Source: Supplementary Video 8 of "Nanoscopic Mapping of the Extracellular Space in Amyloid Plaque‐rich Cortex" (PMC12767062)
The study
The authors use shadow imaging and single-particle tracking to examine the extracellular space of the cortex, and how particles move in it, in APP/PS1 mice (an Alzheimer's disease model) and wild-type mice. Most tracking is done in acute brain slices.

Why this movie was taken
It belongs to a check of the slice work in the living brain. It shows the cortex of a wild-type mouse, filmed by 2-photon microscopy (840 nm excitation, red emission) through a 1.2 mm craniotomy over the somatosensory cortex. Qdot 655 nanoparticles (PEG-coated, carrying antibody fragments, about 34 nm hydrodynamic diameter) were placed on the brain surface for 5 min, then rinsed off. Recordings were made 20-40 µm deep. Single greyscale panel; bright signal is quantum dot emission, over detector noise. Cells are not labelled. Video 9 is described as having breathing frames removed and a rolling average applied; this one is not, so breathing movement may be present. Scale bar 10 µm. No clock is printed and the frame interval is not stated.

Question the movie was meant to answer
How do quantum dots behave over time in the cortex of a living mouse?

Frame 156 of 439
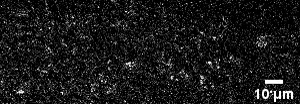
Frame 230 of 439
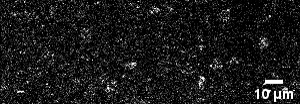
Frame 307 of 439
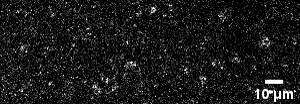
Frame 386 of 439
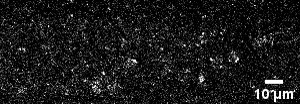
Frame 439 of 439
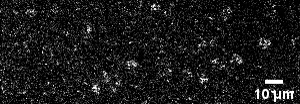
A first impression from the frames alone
A narrow, intermittent track appears below the cluster, holds its position and vanishes. Seen: the kymograph shows a thin, broken horizontal track, separate from the cluster, from about frame 378 to 412. It keeps nearly the same position for some 30 frames and then is lost. The close-up of frame 388 has a small spot near this place. It is much narrower than the cluster. Inference: a single blinking dot may have paused in an extracellular gap, or left the cluster, before moving, going dark or leaving focus. This would be a short-lived local dwell, unlike the long retention of the main sites.

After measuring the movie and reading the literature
Faint brief spot beside a bright cluster
A faint spot does appear for about 35 frames below a bright nanoparticle cluster in one living mouse cortex, but at least 34 cleaner brief spots occur elsewhere in the same movie, and neither blinking nor a pause in a gap between cells can be shown.

What cannot be tested comes first. This movie has one plane, no labelled cells and few photons, so it cannot show that the spot is a single quantum dot, that it lies between cells, or that it came to rest there.

What is seen: a compact spot appears about 4.7 µm below the centre of the bright cluster, near frame 377, after 376 frames of flat signal. Creep and breathing were corrected, and a neighbouring spot stayed visible throughout, so neither explains the onset. Its contrast is about 4.7 background SDs, at a site chosen after the fact.

Two parts of the first description do not hold up. The track is not demonstrably intermittent: its fluctuation is within the range of equally bright pixels and has no memory from frame to frame. Blinking with dwells of four or more frames would almost always show such memory, though blinking of one or two frames would be hidden. Nor does it cleanly vanish: the spot's own position goes dark, but within three pixels the later signal still reaches 6.3 against 9.1. It also wanders sideways by about 0.7 µm.

The spot is not unusual. A strict search for places that brighten for about 33 frames and are dark before and after found 34 outside the clusters, against one negative control event. The search detected 39 of 40 injected spots, and 31 of 40 passed the strict rule. The candidate is among the weakest, and does not pass. Brief local brightening is therefore common in this recording; I make no claim about other animals or depths.

Its cause is open. I first favoured a feature of the cluster's rim, since weak spots follow along the same edge. Two tests came out against this: only 7 of 34 brief spots lie within 9 pixels of a cluster, where area alone predicts about 11, and the spot does not track cluster brightness (r=0.08 while on). A separate particle is about as likely. 

Video 9 is the same recording, extended, and is not a repeat. In the wild-type slice movie, spots that stay, switch off, return or jump are visible by eye in selected kymographs.

The source reports restricted motion in vivo as a pooled result from 1048 MSD curves. Fig S9, which shows this experiment, could not be displayed, so its example tracks remain unchecked. The nearest opened work already describes blinking and immobile quantum dots in brain slices. What is left is one weak event in one recording, of low interest.

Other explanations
1. Rim feature of the cluster (about 45%): see above; evidence on both sides. 
2. Separate particle or aggregate in or out of focus (about 45%). For: compact, a dark gap between it and the cluster, not correlated with cluster brightness. Against: no entry or exit path seen; x wanders 0.7 µm. Within this, a single dot truly held in extracellular space is about 6%, and a dot that came off the cluster about 5% (no connecting track). 
3. Noise or creep only (about 10%). For: site chosen after the fact; 3-7 equal maxima in dim background per window. Against: z≈4.7, flat trace beforehand, 34 to 1 excess of positive events overall. 
Multi-frame blinking is disfavoured as the cause of the gaps; breathing frames and photon noise suffice. Faster blinking is open.

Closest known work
Nearest: PMC4793083 (opened, passages): single quantum dots in rat brain slices with unsynchronised blinking, immobile dots and fast extracellular dots. Same: quantum dots that blink or stick in brain tissue. Differs: slices, spinning disk, receptor-targeted dots. 
PMC12767062 (source, opened): same recording; pooled confined motion only. 
PMC10242443 (opened, passages): Qdot 655 confinement in hippocampal slices; population measures. 
PMC3292839 (opened, passages): quantum dots, including PEG-coated 655, taken up by microglia; a possible identity for the clusters, untested here. 
PMC7351768, PMC9479209 (not opened; abstracts only): nanotube tracking in slices. 
Left as new: only that a weak brief spot is seen in this one in vivo recording.

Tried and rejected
Creep across the line: rejected. Whole-region focus loss: rejected by the persistent neighbour. Video 9 as a repeat: rejected; its frames match Video 8 in order, mostly at 0.86-0.91, to about Video 9 frame 1171, then run on. There the site is mostly dark, with a weak late return (7.8, background SD 2.5). Multi-frame blinking: no support. My own first preference for the rim: weakened, since brief spots are not enriched near clusters and the spot does not follow the cluster. Event counts in Video 7: not informative (574 positive, 473 negative).

